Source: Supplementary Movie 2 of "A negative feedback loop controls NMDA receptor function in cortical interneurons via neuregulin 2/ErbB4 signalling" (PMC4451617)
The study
The authors use cultured rat hippocampal neurons and acute mouse brain slices to examine how NRG2, a ligand made as a transmembrane precursor, its receptor ErbB4 and NMDA receptors relate to each other.

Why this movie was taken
It is live imaging of Venus-NRG2 in cultured rat hippocampal neurons given glutamate without the NMDA receptor blocker AP5; a companion movie has AP5. Neurons were infected at 3 days in vitro with AAV carrying NRG2 fused to Venus in its extracellular part (Synapsin I promoter) and imaged at 21 days on a spinning disk microscope at 37 °C. Venus (yellow) reports the tagged NRG2; the paper describes clusters of it on cell bodies and proximal dendrites. One frame every 30 s: about 5 min baseline, then 20 µM glutamate in the bath for about 10 min. Single panel; the file opens with a title card, and later frames carry a clock (read as min:s) and a treatment label. Scale not stated for the movie.

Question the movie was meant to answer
Does the Venus-NRG2 signal change after glutamate is added, and if so how, where and over what time?

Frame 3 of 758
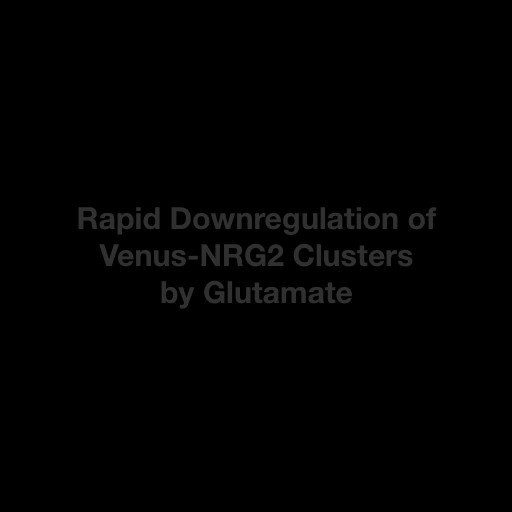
NRG2 is made in neurons as a membrane-spanning precursor, with the EGF-like domain that activates the receptor tyrosine kinase ErbB4 facing outside the cell. In general, proneuregulins signal after proteases cut the ectodomain free, so a neuron can hold ligand at its surface and release it on demand. ErbB4 in forebrain is found mainly in GABAergic interneurons, but the Synapsin promoter drives the tagged protein in neurons broadly, so the filmed cell need not be an interneuron.

Bath glutamate will open NMDA receptors, letting in calcium, along with AMPA and other glutamate receptors. The experiment asks whether this acts back on NRG2 clusters at the soma and proximal dendrites. Because Venus sits in the extracellular part, shedding should carry the signal away into the medium. Dispersal would spread it along the membrane, and endocytosis would move it inside, perhaps dimming it by acidification. Bleaching or focus drift could also lower it, which the baseline helps to judge.

No neuron is visible yet, so the resting state of the clusters is unknown. The title card announces "rapid downregulation" by glutamate, which is the authors' conclusion; loss, its timing and its place remain to be seen, and this movie alone cannot assign it to NMDA receptors.

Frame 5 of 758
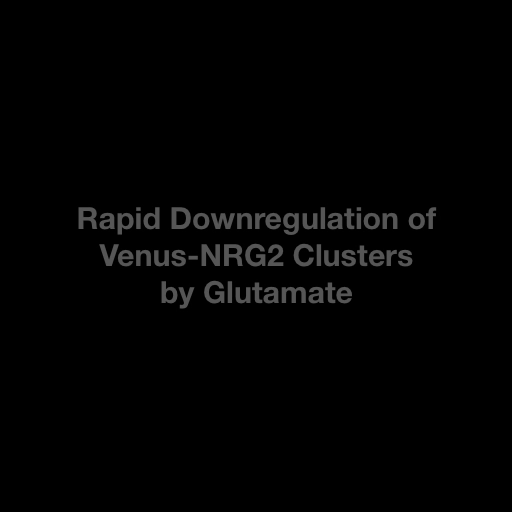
No neuron has been shown yet: the title card is still fading in, so this interval holds no information about Venus-NRG2, and the resting state of its clusters and their response to glutamate both remain open.

When the cell appears, the baseline will matter most for how stable the clusters are before glutamate arrives. If neurons hold proNRG2 in anchored surface patches, as the paper's description of clusters on soma and proximal dendrites suggests, those patches should keep their positions and brightness over the first five minutes. A slow decline already under way would instead point to bleaching, focus drift or constitutive turnover, and only a change in rate after glutamate could then be credited to the treatment.

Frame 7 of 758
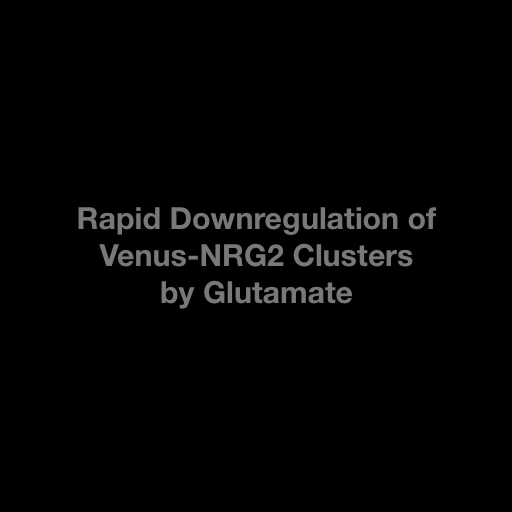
The neuron has still not been shown: only the title text has brightened, so nothing can be said yet about Venus-NRG2 at rest or under glutamate.

One point is worth settling before the cell appears. Venus is part of the NRG2 molecule, so the signal reports every tagged copy that still carries its extracellular part, whether on the surface or in the secretory pathway, where that part faces the lumen. A neuron overexpressing the precursor from a Synapsin promoter will probably hold some in the ER and Golgi near the nucleus. Glutamate could quickly remove the surface patches by shedding while leaving that internal pool largely untouched, so loss of discrete puncta with a persisting perinuclear haze would fit release from the membrane. Equal fading of both pools would fit bleaching or focus drift better.

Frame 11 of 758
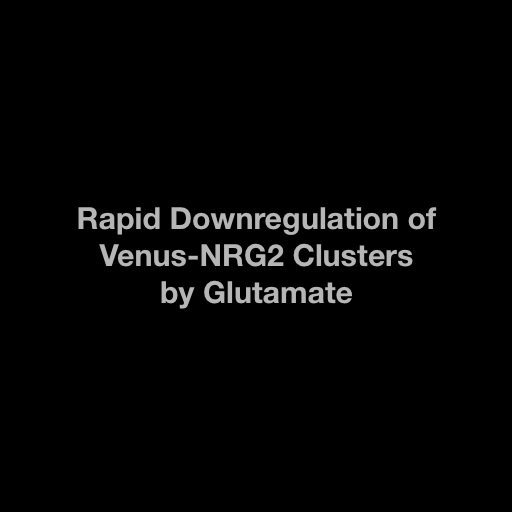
The neuron is still hidden behind the title card, so the system shows no change here, and both the resting state of the Venus-NRG2 clusters and their response to glutamate remain open.

Work on another protein makes dispersal a serious rival to shedding. In cultured hippocampal neurons, the potassium channel Kv2.1 also forms large clusters on the soma and proximal dendrites, where the ER lies close under the plasma membrane. Glutamate disperses them within minutes through calcium entry and calcineurin, without removing the channel from the surface. If NRG2 is held in similar domains, which is a guess from this movie alone, glutamate could loosen its anchoring before or instead of cutting it. Clusters blurring into a brighter surrounding membrane would favour dispersal. Clusters dimming with no gain around them would favour shedding, although spread-out molecules could be too faint to see.

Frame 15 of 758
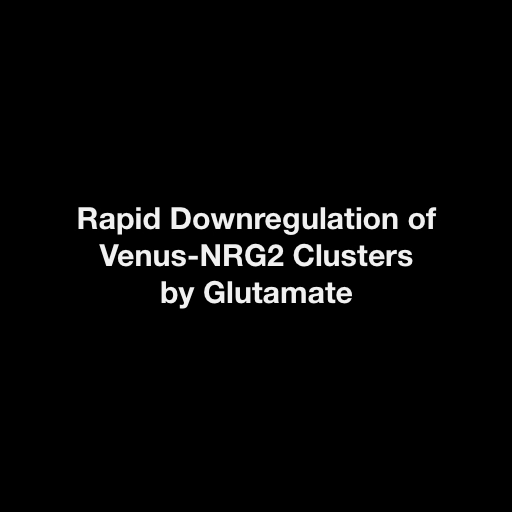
The neuron is still hidden behind the title card, so nothing has been learned about Venus-NRG2 clusters at rest or under glutamate.

One more alternative is worth having ready. In mature cultured neurons, sustained glutamate can drive sodium, chloride and water into the cell, so the soma swells and dendrites become beaded within minutes. Swelling could shift membrane out of the thin optical section of a spinning disk microscope and make clusters look dimmer or displaced without any NRG2 being lost. Whether 20 µM for 10 minutes does this here is unknown. If the outlines of soma and proximal dendrites hold steady while the clusters fade, swelling becomes a poor explanation and a change in NRG2 itself a better one. If the outlines round up or bead along with the fading, the two effects will be hard to separate.

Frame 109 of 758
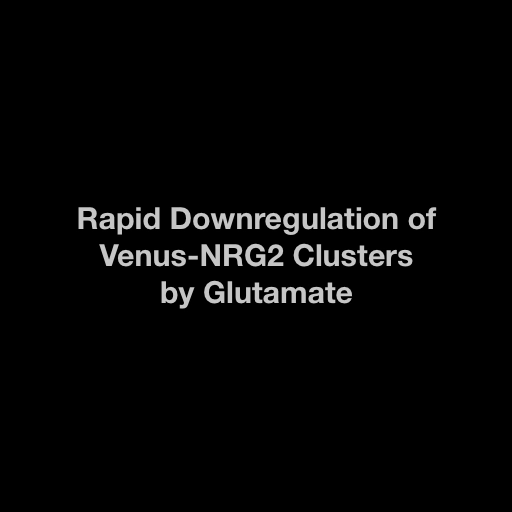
The neuron is still out of view: the title text has only begun to fade, so Venus-NRG2 at rest and under glutamate both remain unknown, and none of the earlier alternatives is strengthened or weakened.

Timing could help separate those alternatives once glutamate arrives. NMDA receptors open within milliseconds and calcium rises within seconds, so at one image every 30 s the trigger itself will look instantaneous. What the movie can resolve is the slower step downstream. In other systems, calcium-stimulated ectodomain shedding, cluster dispersal and endocytosis all unfold over minutes, so speed alone will not tell them apart. A sharp break in the clusters' brightness soon after addition would still tie the change to receptor activation. A long delay would instead suggest slow bath mixing or a secondary consequence such as swelling.

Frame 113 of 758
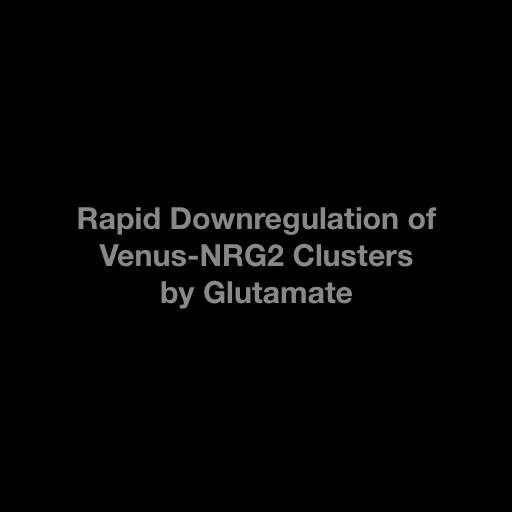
The neuron is still hidden behind the fading title card, so this interval shows nothing about Venus-NRG2 clusters, either at rest or under glutamate, and the earlier alternatives stand as they were.

One limit on interpretation can be added. Glutamate in the bath reaches every cell in the culture, so the filmed neuron will be driven both by its own receptors and by synaptic input from excited neighbours. In general, bath glutamate also reaches extrasynaptic NMDA receptors on the soma and dendritic shafts, the compartments where the paper describes the clusters. Any change in NRG2 could therefore begin with local calcium entry beside a cluster or with depolarization of the whole cell. Clusters changing together across soma and dendrites would fit either route, so this movie probably cannot separate them.

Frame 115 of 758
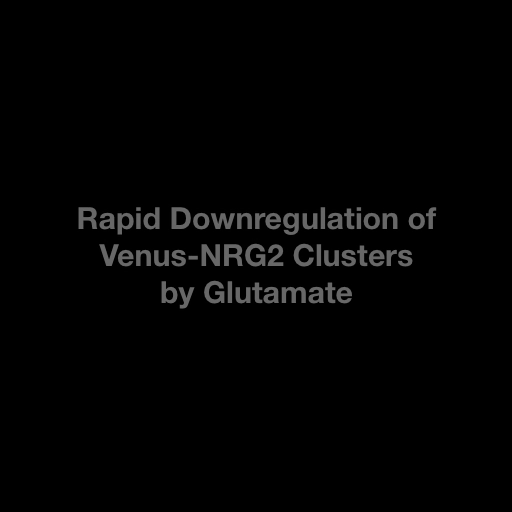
The neuron is still hidden behind the fading title card, so Venus-NRG2 shows no biological change here, and its resting state and response to glutamate remain open.

One possible artefact can be weighed in advance. In other cultured neurons, sustained glutamate acidifies the cytosol as calcium enters and is pumped out, and this can dim pH-sensitive fluorescent proteins without any protein being lost. Venus on NRG2 is largely protected from this because it faces the medium at the surface and the lumen inside the secretory pathway. Fading of surface clusters would therefore be hard to blame on cytosolic pH, although copies taken up into acidic endosomes could still dim.

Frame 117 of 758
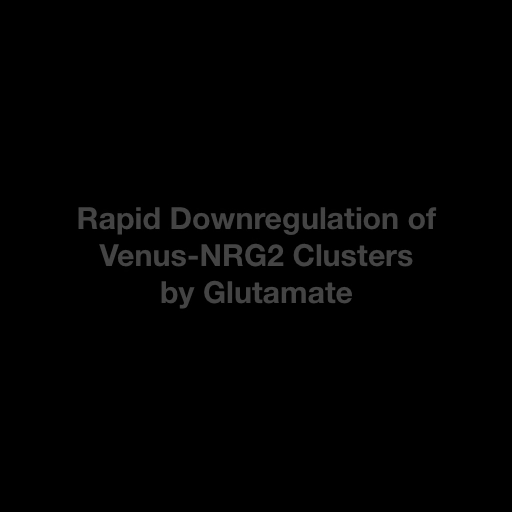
The neuron is still hidden behind the fading title card, so Venus-NRG2 again shows no biological change, and its resting state and response to glutamate remain open.

Resupply is one more thing to consider when reading any loss. In general, a newly made membrane protein needs tens of minutes to fold, pass through the Golgi and reach the surface, so new synthesis could hardly refill clusters during about 10 min of glutamate. Precursor already waiting in the secretory pathway could arrive sooner. A cluster's brightness will therefore report the balance between removal and delivery. If clusters fade and stay faint, removal probably outpaces delivery. If they return at the same sites, the anchoring sites probably survived, and reassembly of dispersed molecules or delivery of stored NRG2 would be likelier than new synthesis.

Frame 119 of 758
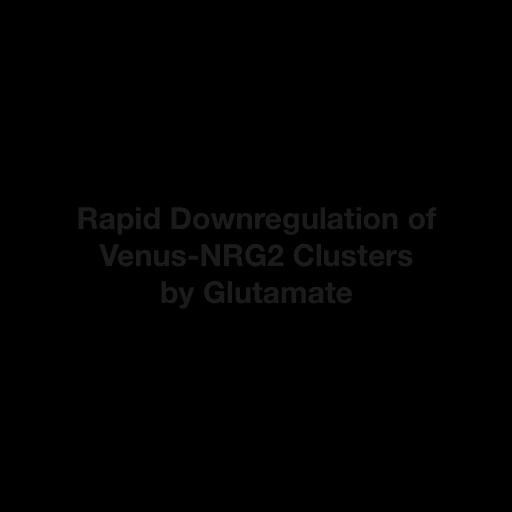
The neuron is still hidden behind the nearly vanished title card, so Venus-NRG2 shows no biological change, and its resting state and response to glutamate remain open.

One refinement to the shedding prediction is useful. I assumed that cut ectodomain would carry Venus off into the medium, but NRG2 has an Ig-like domain as well as the EGF-like one. In neuregulin 1, the Ig-like domain binds heparan sulfate proteoglycans and can hold released ligand near the cell surface. Shed Venus-NRG2 could probably be retained in the same way, or bind ErbB4 on the same cell or a neighbour. Cleavage could therefore run ahead of visible fading, and clusters that persist would not prove the precursor is intact. Clear loss would mean that the tagged part had left the cluster, whether by release, dispersal or uptake.

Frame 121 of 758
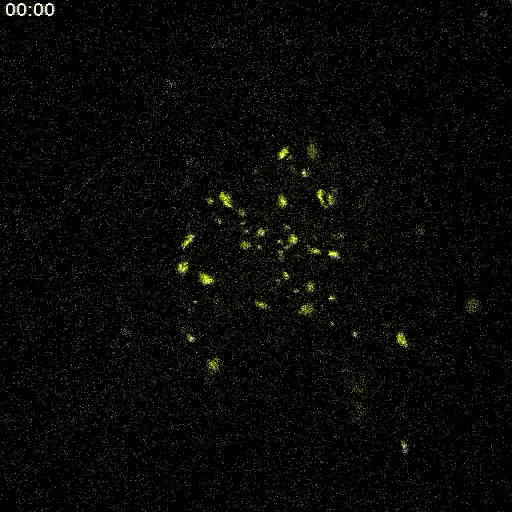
At rest, the neuron concentrates Venus-NRG2 in discrete patches instead of spreading it evenly over its membrane. Roughly thirty to forty patches appear at clock zero, before glutamate. The larger, brighter ones mostly surround a central group of smaller spots, and a few lie further out. This probably represents a soma with patches on its surface and on nearby dendrites, though no cell border is visible.

The gaps between patches look dark but are not empty: a weak, roughly soma-wide signal stands above the surrounding field. It could be precursor in the ER and Golgi, unclustered NRG2 on the membrane, out-of-focus light or autofluorescence.

Such sharp concentration suggests that something anchors the precursor or traps it as it diffuses, but one frame cannot show whether the patches are stable or on the surface. Some of the central spots could be intracellular vesicles. With no outline to follow, my earlier swelling test must rely on whether patches shift relative to one another.

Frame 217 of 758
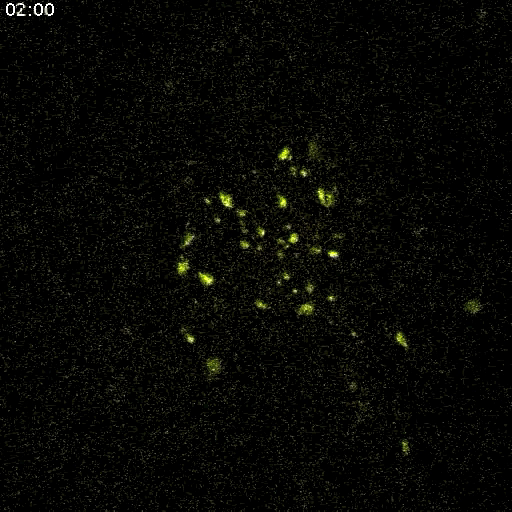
Before glutamate, the neuron keeps its Venus-NRG2 in stable patches. Over two minutes nearly every patch, including the small central spots, holds its place relative to its neighbours, and most keep similar brightness. This fits precursor held by a lasting scaffold or membrane domain, although individual molecules could still exchange within a steady patch. It also weakens my suggestion that the central spots are vesicles, at least actively transported ones, which typically move micrometres within 30 s; stationary endosomes remain possible.

A few sites vary: an elongated patch at the edge of the group and a faint one at its far end look weaker, while a small spot nearby becomes clearer. Noise or slight focus change could explain this as readily as local turnover. With no uniform decline, bleaching and constitutive shedding appear slow so far. The constant spacing also gives a reference for later swelling.

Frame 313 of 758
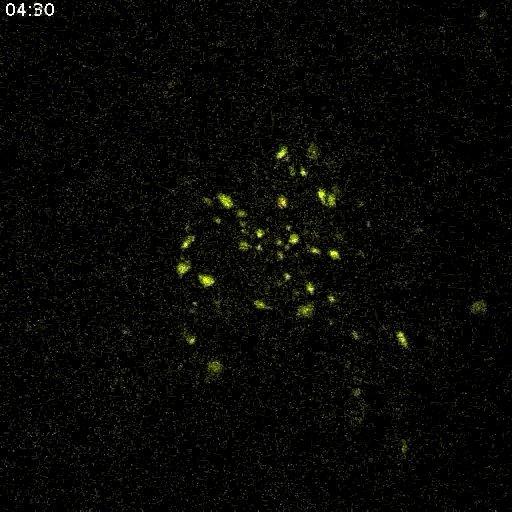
The resting neuron still keeps its Venus-NRG2 in the same patches at 4:30, with no glutamate label yet, so the baseline now extends over most of the planned five minutes. Patches around and within the central group hold their spacing and roughly their brightness. In general, membrane proteins diffuse far enough in minutes to blur such patches unless something confines them, so a lasting anchor or membrane domain remains the best guess. Steady brightness also means that any shedding, uptake or bleaching is slow or balanced by delivery.

The patches are not completely rigid. One cleft patch now looks more clearly like two lobes, a small spot below the centre brightens while its neighbour fades, and the outlying patch farthest to one side shifts slightly. Minor remodelling, local membrane movement or focus change could explain these differences. Widespread fading after glutamate would therefore stand out clearly against this baseline.

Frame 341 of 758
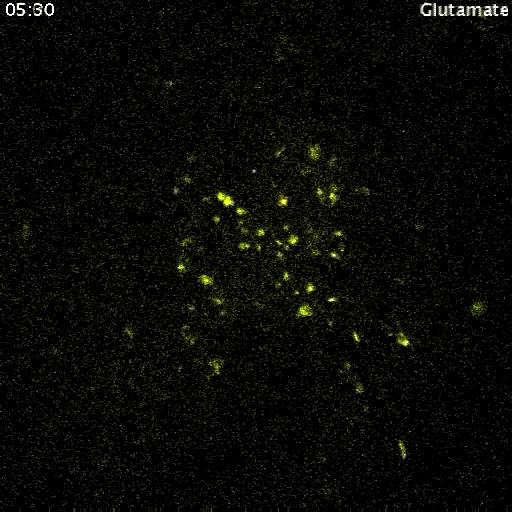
In the first image labelled glutamate, 5:30, the neuron's Venus-NRG2 patches change abruptly but in both directions, most likely because adding solution shifts the focal plane slightly. Through 5:00 they had held steady. Now several around the central group dim and an elongated one below it almost disappears, while a patch on the opposite side brightens as two lobes, the broad one below the centre strengthens, and faint new spots appear in the periphery. Summed over the group, the signal barely changes.

The companion neuron, filmed with AP5, shows a comparable mixture and a similar average drop of about 15% at the same step, then recovers most of it by the next image. This mixed change is therefore no evidence yet of NRG2 loss.

One feature differs: the weak signal between patches rises here by about a quarter, but not in the companion neuron. Clusters may be starting to release NRG2 into the surrounding membrane, though defocus could contribute. Preserved spacing argues against gross swelling.

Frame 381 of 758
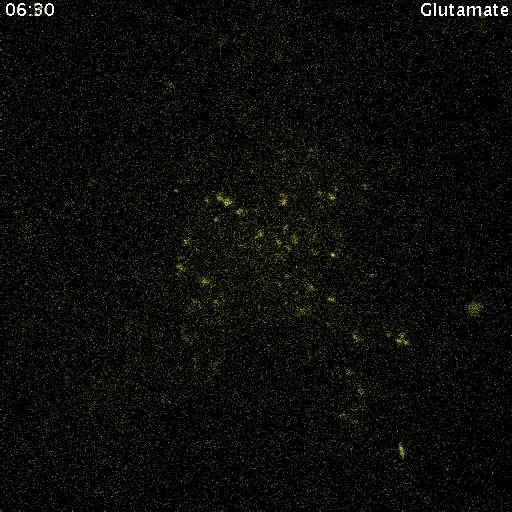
Within the first minute after the glutamate label appears, the neuron loses most of the Venus-NRG2 signal from its patches, after holding it steady for five. About half is left at 6:00 and just under 40% at 6:30, including the two-lobed and broad patches that had brightened at 5:30, so those gains were transient. The survivors keep their spacing, making gross swelling or sideways movement a poor explanation, and the abrupt break rules out steady bleaching.

As the patches empty, the weak signal between them grows to about half again its late-baseline strength. That is what dispersal predicts: NRG2 probably comes off its anchors and spreads through the membrane. The gain recovers only part of what the patches lose, so some tag is probably already leaving the cell, or the thinly spread part is too faint to see. In other work, NMDA receptor activation dephosphorylates proNRG2, frees it from the ER protein VAP and promotes cleavage by ADAM10 [PMC9917868], so dispersal and shedding need not be rivals.

Two outlying patches resist: an elongated one keeps its peak brightness and a round one does not dim at all. They may lie at another depth, or the round one outside this cell. Endocytosis is not excluded.

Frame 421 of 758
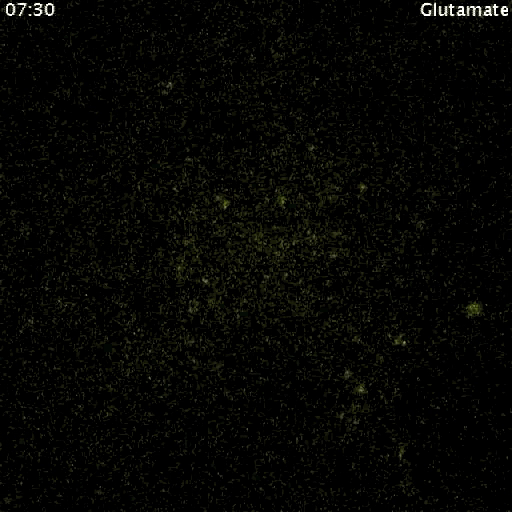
The neuron has now lost about four fifths of its clustered Venus-NRG2, two minutes after the first glutamate-labelled image. Fading continues through 7:00, and by 7:30 the central spots are gone and only a few dim remnants mark former patches. These stay at their original sites, so patches empty in place instead of migrating or merging.

The soma-wide haze, which strengthened while the patches emptied, stays high at 7:00 and then weakens at 7:30. A rise followed by a fall suggests two steps: NRG2 first spreads out of its clusters, then the tagged part is lost from the membrane, probably by shedding. Dispersal alone would leave the haze raised unless it thinned out along the dendrites, and uptake into acidic endosomes could also dim it.

The elongated outlier that had resisted has now mostly faded, about a minute behind the soma patches. The broad round one remains the main exception; it may be debris or lie outside this neuron. A dim string of spots beyond the soma group, probably along a dendrite, keeps roughly its baseline level. No patch recovers, so any delivery is not matching removal.

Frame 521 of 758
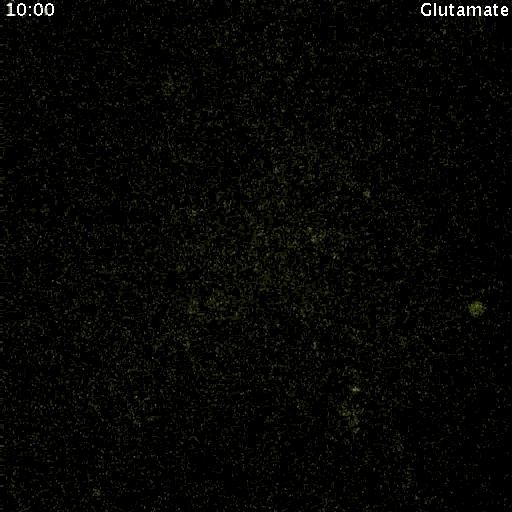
The neuron keeps its soma and nearby dendrites almost empty of clustered Venus-NRG2: the last remnants at former patch sites fade by about 8:30, and no patch refills by 10:00. Loss was therefore fast at first, then levelled off with only a few per cent of the patch signal above its surroundings while glutamate was still present, as expected if a finite surface store is used up and delivery cannot rebuild it. This says nothing about recovery after glutamate is removed.

The soma-wide haze declines unevenly and by 10:00 is close to the level it had before glutamate. The NRG2 that appeared to spread out of the clusters has thus not stayed visible on the soma, which favours shedding of dispersed protein, though fluorescence loss alone cannot prove cleavage. What remains was largely there at rest and could be internal precursor, autofluorescence or out-of-focus light. No new bright vesicles appear, so uptake gains no support, although acidified endosomes could be dim.

The round outlier stays bright, so detection has not failed generally. The dim string of spots below the soma, probably along a dendrite, also persists at about its baseline level.

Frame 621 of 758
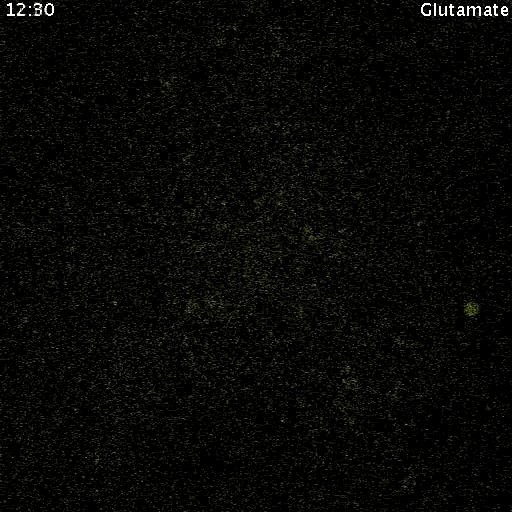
The neuron has settled into a depleted state: no Venus-NRG2 patch rebuilds between 10:00 and 12:30, about seven minutes after the first glutamate-labelled image. While glutamate remains, delivery of stored precursor evidently does not restore the clusters, or whatever gathered NRG2 at those sites no longer holds it.

Faint spots persist along the lower and upper sides of the soma group, but they are mostly not residues of the lost clusters. They sit where no bright patch lay at baseline, were weakly visible there before glutamate, and became clearer around its addition. They could be internal protein or autofluorescent material brought into focus, or small protected sites.

The soma-wide haze stays near its pre-glutamate level. Freely released ectodomain should diffuse away within seconds to minutes, so this signal is more likely a cell-associated internal pool or autofluorescence than recently shed ligand. The string of spots below the soma flickers without a clear trend, and the bright round outlier shows that detection still works.

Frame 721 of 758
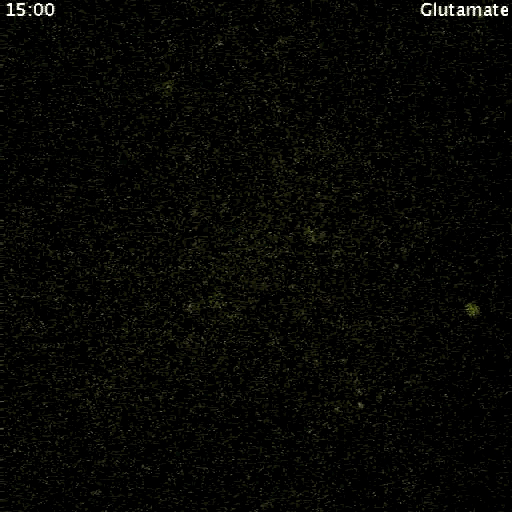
The neuron stays depleted from 12:30 to 15:00, about nine and a half minutes after the first glutamate-labelled image, with no sustained rebuilding of any Venus-NRG2 patch. Most of the loss took about two minutes, so replacement must be slow, or blocked by continuing removal or lost anchoring. If the loss ends in shedding, which remains likeliest but unproven here, this neuron would release most of its clustered ligand in one early burst and then have little left to signal to ErbB4.

The faint spots along the lower and upper sides of the soma group flicker but recur at the same places, so they are real signal that resists glutamate, probably internal or autofluorescent. The string of spots below the soma has weakened and is now barely distinguishable from noise, while the haze persists without clear change.

In the companion movie, a neuron given the same glutamate with AP5 keeps about 95% of its patch brightness over this period. The depletion therefore probably needs NMDA receptors and is not simply bleaching or repeated imaging, though each condition shows only one cell.

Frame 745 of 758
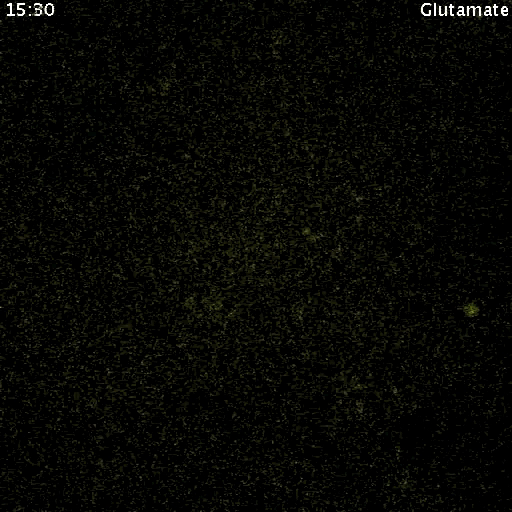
The neuron remains depleted of clustered Venus-NRG2 at 15:30, ten minutes after the first glutamate-labelled image, with no patch rebuilding: the former sites hold only a few per cent of their baseline signal above their surroundings. The faint spot on the upper side of the soma group looks slightly more compact and the lower pair recurs, but these differences are within earlier flicker. The weak soma-wide haze shows no lasting change.

Five minutes of stability, about two minutes of steep loss and then a long floor fit a triggered removal of a mostly finite clustered store. The haze that rose and fell during the loss suggests that NRG2 first left its anchors and then lost its tagged part, probably through NMDA receptor-driven dispersal and shedding. Uptake into dim endosomes is less supported but not excluded. Detecting NRG2 fragments in the medium, or surface-labelling the cell, would help distinguish them.

A lasting change in focal depth remains possible in principle, because the bright outlier may lie at another depth. It is unlikely, since the AP5 neuron recovered most of its signal after a similar jolt at addition. The movie cannot show whether clusters return once glutamate is removed.

